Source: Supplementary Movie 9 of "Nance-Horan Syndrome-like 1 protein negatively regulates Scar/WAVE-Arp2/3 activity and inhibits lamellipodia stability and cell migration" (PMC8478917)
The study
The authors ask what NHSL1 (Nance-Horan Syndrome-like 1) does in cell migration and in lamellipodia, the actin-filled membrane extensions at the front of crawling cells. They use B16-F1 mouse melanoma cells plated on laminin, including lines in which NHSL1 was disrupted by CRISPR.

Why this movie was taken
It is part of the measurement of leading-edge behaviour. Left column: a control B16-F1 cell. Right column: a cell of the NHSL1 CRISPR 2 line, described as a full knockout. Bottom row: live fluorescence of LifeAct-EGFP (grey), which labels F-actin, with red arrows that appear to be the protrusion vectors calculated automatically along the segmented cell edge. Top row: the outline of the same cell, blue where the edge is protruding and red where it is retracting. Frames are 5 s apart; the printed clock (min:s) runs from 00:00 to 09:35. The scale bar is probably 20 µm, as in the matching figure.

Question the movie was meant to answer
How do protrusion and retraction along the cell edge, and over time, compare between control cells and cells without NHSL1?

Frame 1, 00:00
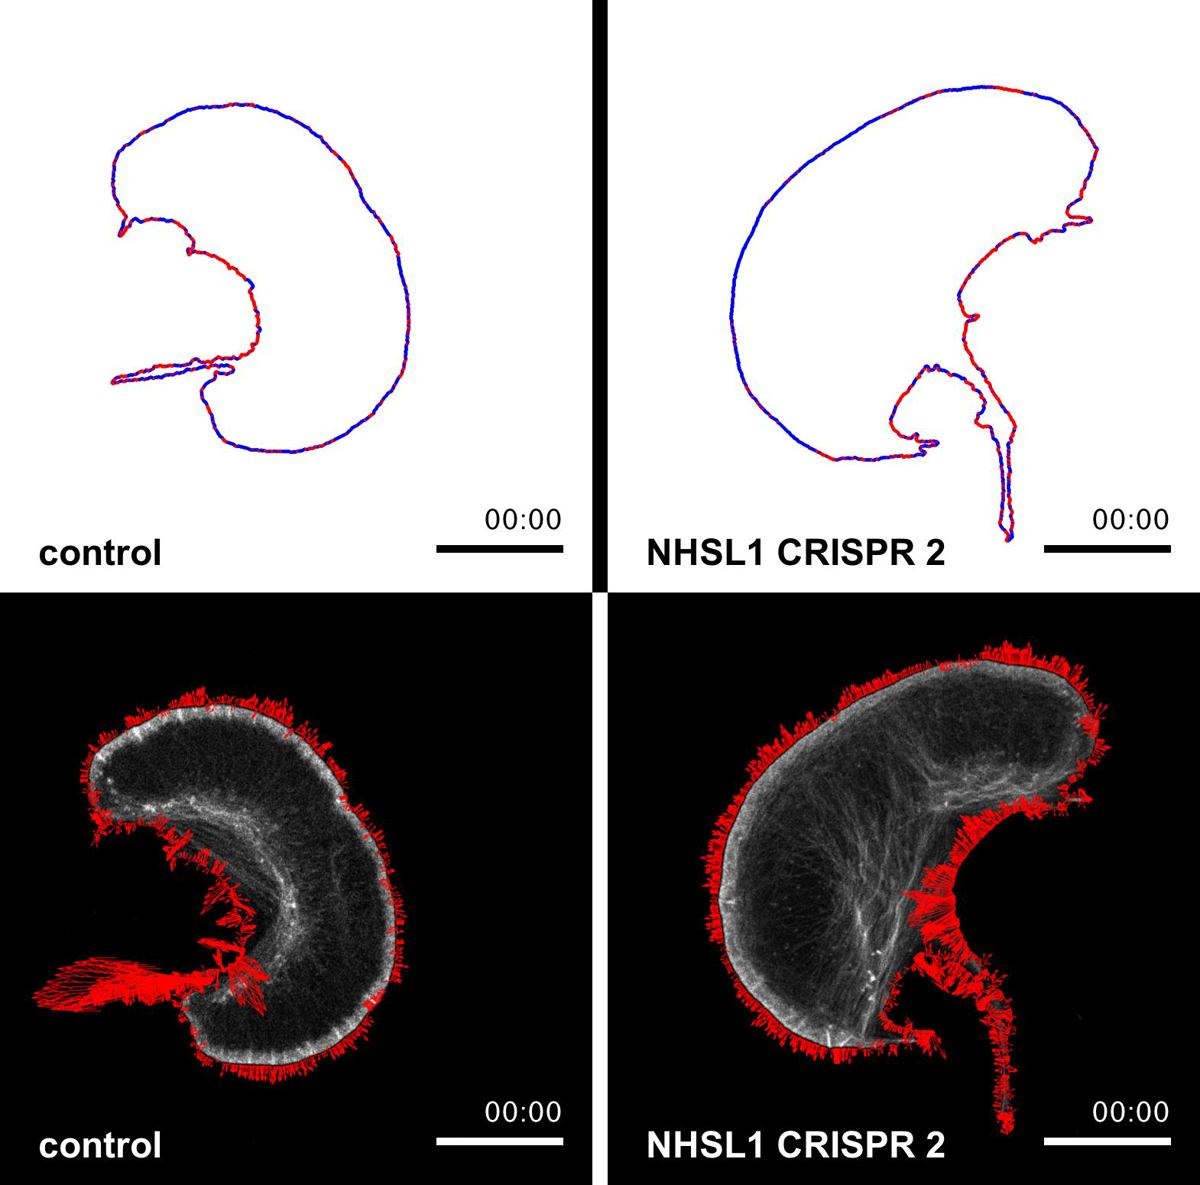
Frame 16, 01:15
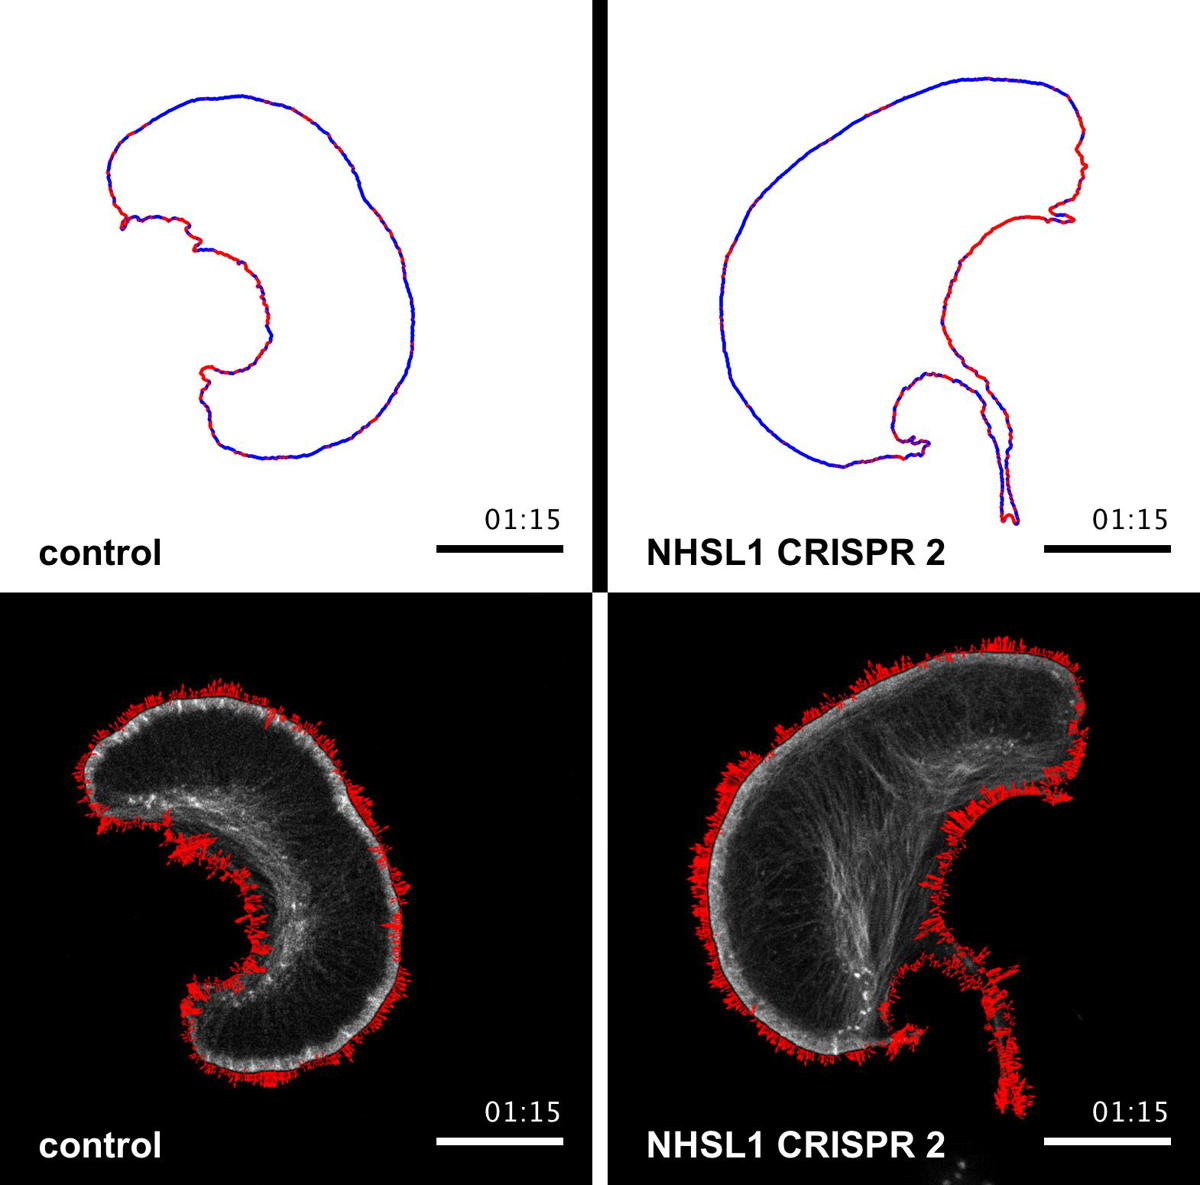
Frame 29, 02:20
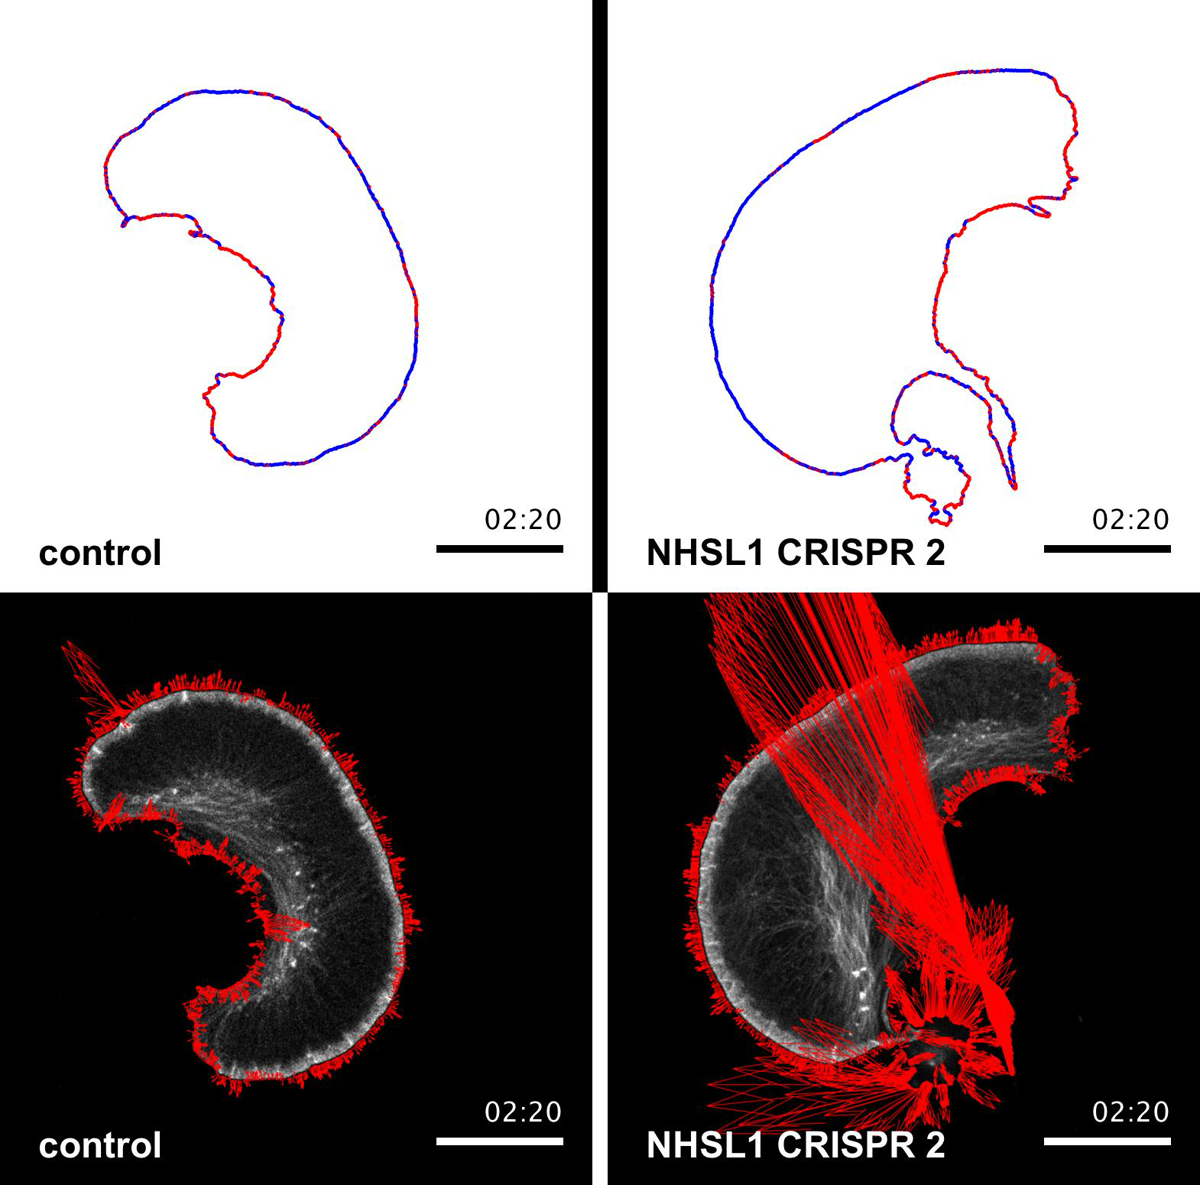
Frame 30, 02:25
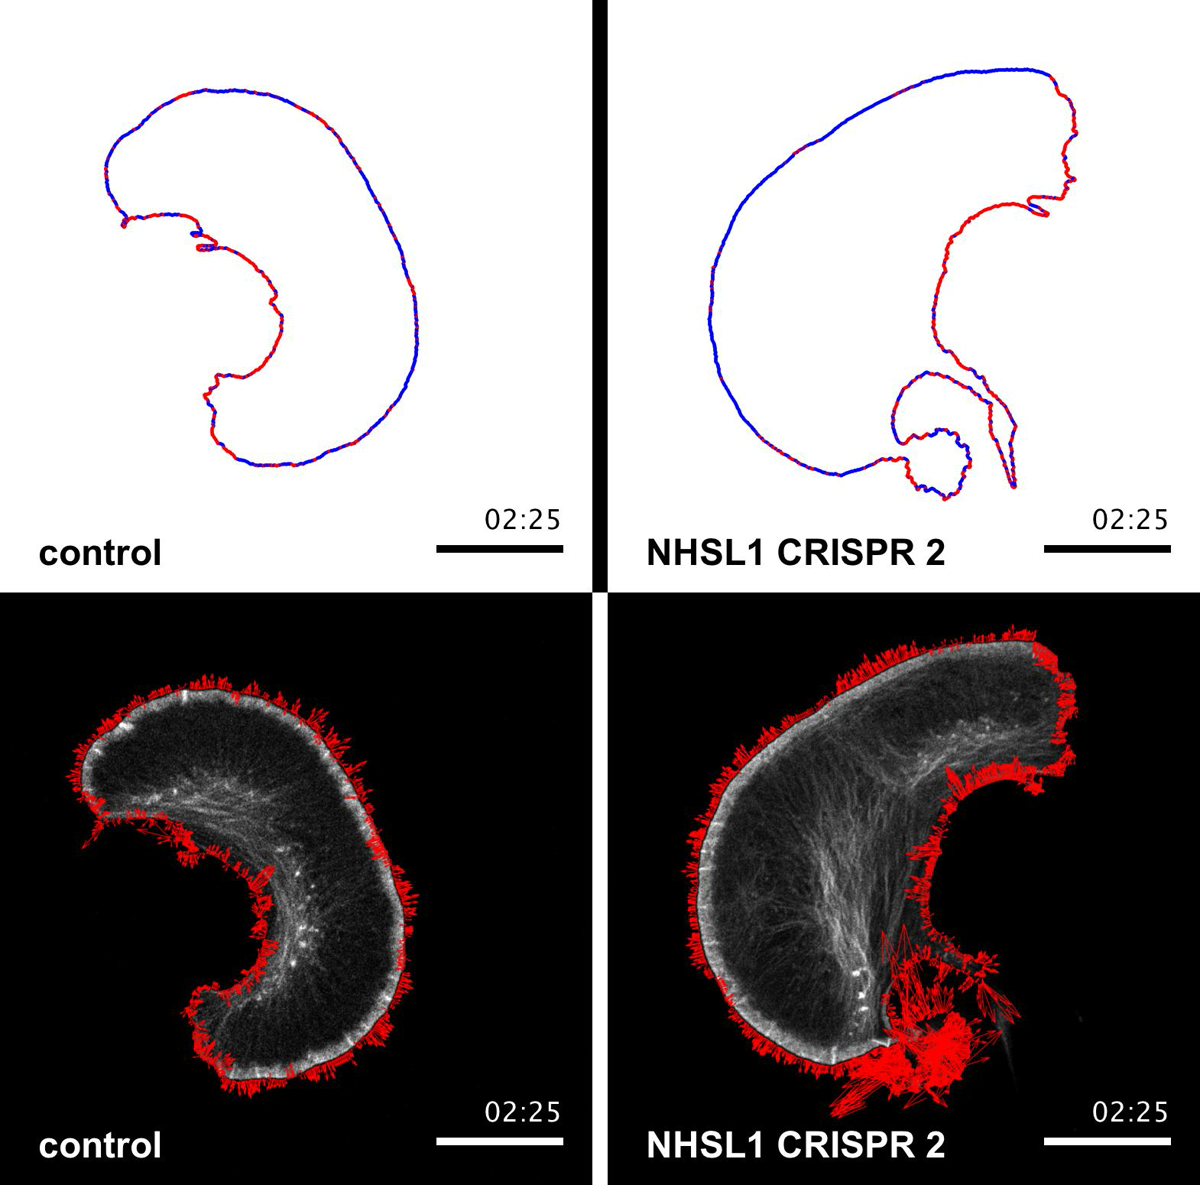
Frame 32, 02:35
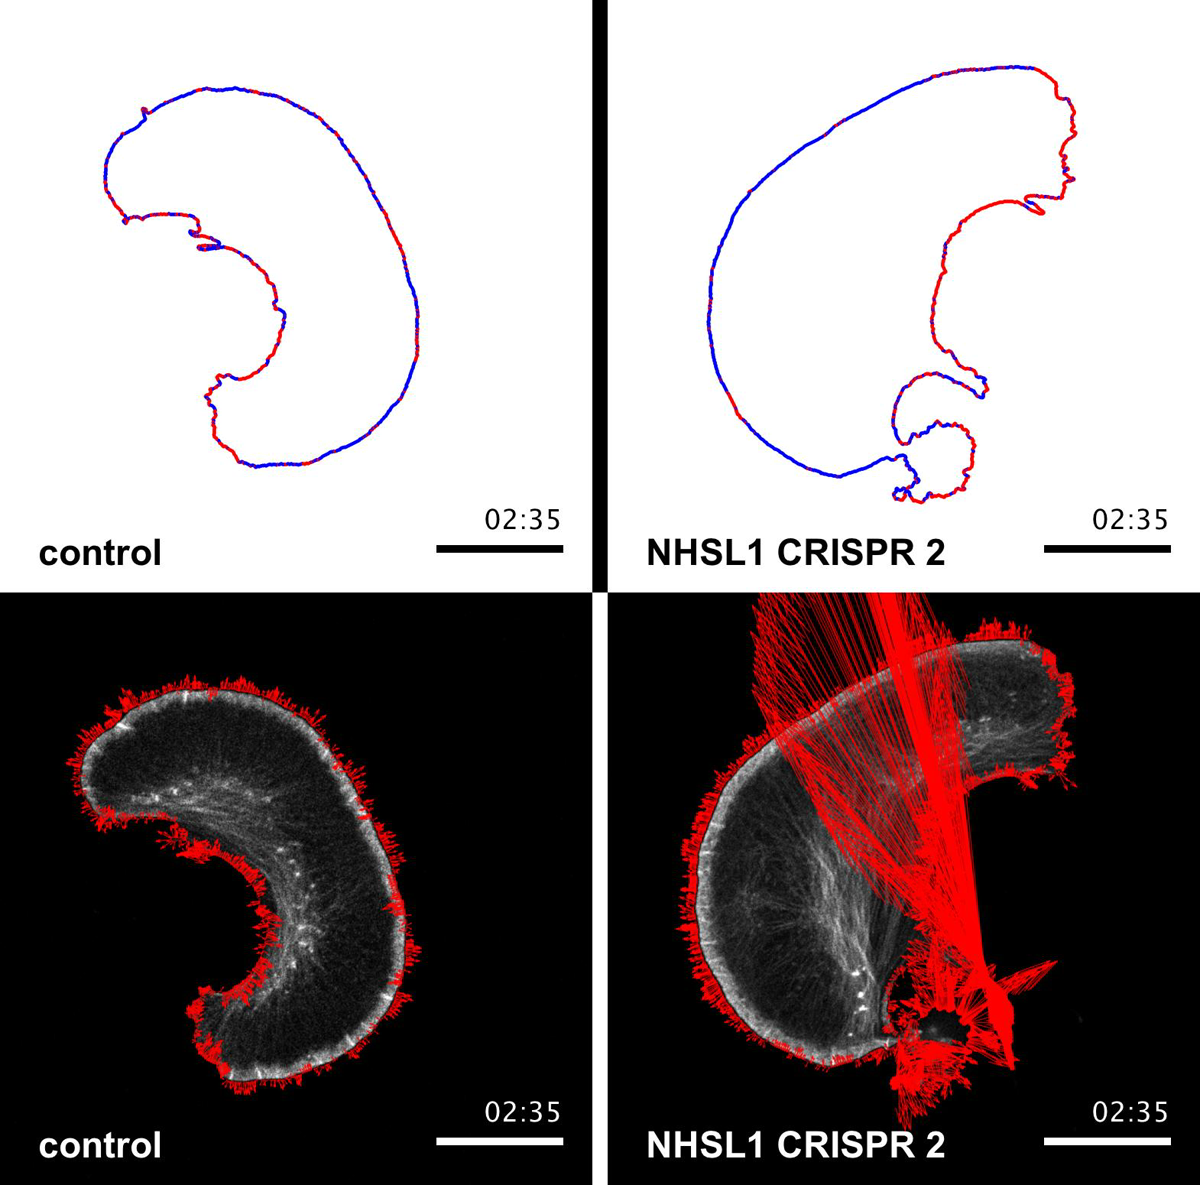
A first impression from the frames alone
The front-interruption difference may largely follow from front speed. Seen: the control's front has more retracting stretches early, while it advances slowly (earlier measurements about 27% retracting at about 0.7 µm/min before 06:10). The share falls to about 19% as it speeds up to about 1.1 µm/min. The knockout, at 1.2-1.4 µm/min, stays near 11-13%. Those speeds mean only about 0.06-0.12 µm of mean advance per 5 s interval, and most red stretches flip back within a few frames. Inference: if the outline has fixed jitter and every sign is coloured without a dead band, a slower edge crosses zero more often. 'Less persistent' could then partly restate 'slower' rather than show a separate loss of persistence control. The alternative is that NHSL1 truly shortens protrusion bouts at matched speed.

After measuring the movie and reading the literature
Faster advance explains most missing retractions in knockout
In this one pair of cells, the cell without NHSL1 shows fewer backward-moving stretches along its front mostly because its front advances faster over wobbles of about the same size; the cause of that speed difference is untested, and the paper's own group data show no speed difference.

The movie compares one control melanoma cell with one lacking NHSL1; the edge is blue where it advances and red where it retracts. Does the knockout's smaller red share mean steadier protrusion, or a faster edge that crosses zero less often?

Limits first. This is one cell of each kind. Matching many cells for net speed, against jitter from fixed cells, could not be done. In the paper's groups (13 and 12 cells) speed does not differ while uninterrupted length does (Fig. 10c,e). Speed therefore probably does not explain the group result, unless the plotted speed counts only protruding points, which I could not check.

The observation holds. The control advances at 0.74 µm/min with 25% red before 06:10, then 1.15 µm/min with 16%; the knockout at 1.32 µm/min with 11.5%. Most red steps are under 0.05 µm and last one or two frames. Over 30 s, about 1% of the control front and none of the knockout front has moved back.

Fluctuation size is nearly equal (SD 0.090 and 0.083 µm per 5 s), and mean plus SD predicts 20.5% and 9.2% retracting against 20.1% and 9.9% seen. Shifting the control to the knockout's speed brings it to 11.1%. Matching on neighbouring segments' speed turns a raw gap of -13 points into +1.4 (CI -1.3 to +4.2). A Movie 10 control at 1.47 µm/min is 12% red, although at matched speed the knockout keeps about 3 points less red than that cell, as large as the offset between the two controls.

The proposed cause is only partly right. Static jitter makes up an estimated 14-25% of the variance; the rest is time-correlated, either real edge motion, as reported in other cells, or correlated segmentation error. The 1 Myc-NHSL1 cell does look jitter-dominated (94%).

For the paper's measure, longest uninterrupted front, speed explains about half of the raw difference (14.3→20.8 against 27.6 µm). The rest accompanies smoother lateral correlation in the knockout (0.63 against 0.35 at 1.2 µm) but disappears once 0.6 µm smoothing is applied (35.9 and 37.9 µm). It thus resides in fine outline roughness whose source is untested.

The displayed control appears slower than every plotted control, so the pair overstates a speed difference. Ignoring brief, small reversals is established practice; only its application to this pair is new.

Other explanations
1. NHSL1 loss makes edge fluctuations laterally broader, apart from speed. Seen: correlation at 1.2 µm is 0.35 [0.33-0.37] in the control and 0.63 [0.59-0.67] in the knockout; 2 of 2 knockout windows (0.60, 0.68) exceed 3 of 3 control windows from two cells (0.32, 0.38, 0.42). On the raw outline, longest run at matched speed stays longer in the knockout, CI of difference 3.6-10.3 µm, also after 0.3 µm smoothing. Against: gone after 0.6-0.9 µm smoothing; the Movie 10 control is inside the knockout range at 3.6 µm (0.26; 0.15 and 0.32), and naturally speed-matched 24 µm windows give 15.7 µm (2 control) and 16.1 µm (12 knockout). So it lies in sub-micrometre outline roughness, which microspikes, sharpness or segmentation could produce. Real and due to NHSL1: about 0.12.

2. Shorter protrusion bouts in the control at matched speed (first reader's alternative). Not supported: protrusion-to-retraction probability per frame 0.118 (control), 0.141 (knockout), CI of difference -0.017 to 0.043. A small 15 s remainder (1.1% against 0.3%) is compatible with it. About 0.15.

3. Stage vibration. Unlikely: interior actin shifts do not predict fast edge motion (r = -0.02, 0.01). A uniform-plus-rigid pattern still fits 11% and 20% of fast variance, so front-wide motion exists but is not seen in the interior.

4. Pixel-lattice locking. No convincing peak; weak test after movie resampling. A 18-21 s band in the knockout's fluctuations (about 3.6 times median power) is unexplained.

5. Pure segmentation jitter. Not in Movie 9 as a whole; likely in the 1 Myc-NHSL1 cell of Movie 10 (lag-1 -0.48, 94% of 5 s variance), whose image is visibly noisier. This says nothing about the 9 plotted cells.

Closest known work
Nearest: PMC5923236 (opened, passages). It smooths edge displacement, discards protrusion events under 720 nm and removes protrusion/retraction switches within 50 s as insignificant. Same principle; such a cutoff would remove nearly all red here. What is left as new is only the application: this NHSL1 pair's red share matched for speed, and the finding that the remaining difference in longest run vanishes with 0.6 µm smoothing.
PMC6091976 (opened, passages): same edge-tracking family; finds frequency and amplitude of edge motion nearly orthogonal and persistence more sensitive than speed to perturbation, which favours a true persistence effect in general. A sign-based share mixes the two.
PMC9033267 (opened, passages): short-lived fine leading-edge fluctuations in HL-60 cells, detectable down to about 65 nm; supports real sub-0.1 µm motion as an alternative to jitter.
PMC10272187 (opened, passages): NHSL1 in a WAVE Shell Complex and whole-cell migration persistence; no comparable edge analysis in the passages read.
PMC8478917 is the source. Other hits seen as abstracts only.

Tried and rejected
Measurements against the reading: (1) Fig. 10e group speeds do not differ. (2) Against the Movie 10 control the knockout keeps a red deficit at matched speed: 2.8 points (CI 1.2-4.3) in a check, 3.6 (2.5-4.6) in a check. The two controls themselves differ by 2.6-3.2 points, so such offsets may be cell-to-cell variation. (3) 24-frame matching on d<0 did not show equality but MORE retraction in the knockout (14.7% against 11.6%, CI 0.8-5.4 points); it rests on unusually fast control and slow knockout blocks and on shared noise. (4) Raw longest run is only about half explained. (5) A small 15 s remainder persists. (6) Jitter is a minority of variance.

An earlier draft gave a speed-independent coherence effect 0.3; checks lowered it. In 24 µm windows the smoothed longest run nears its ceiling, so I rely on the 54 µm arc.

Discarded: checks converted angles to radians twice, so their rigid-motion, lattice and registration-correlation outputs are void, as is the cone output of; redone in a check. A check also stopped on an error.

Positive control: the method detects a non-speed difference (Myc-NHSL1 cell 0.22-0.24 red at 1.25-1.75 µm/min against 0.07-0.13 in the others). Rear edges (SD 0.10-0.13 µm) move, so they are a poor jitter reference. Vector arrows hide the edge in the fluorescence row. Only Movies 9 and 10 are described as showing sign-coloured outlines.

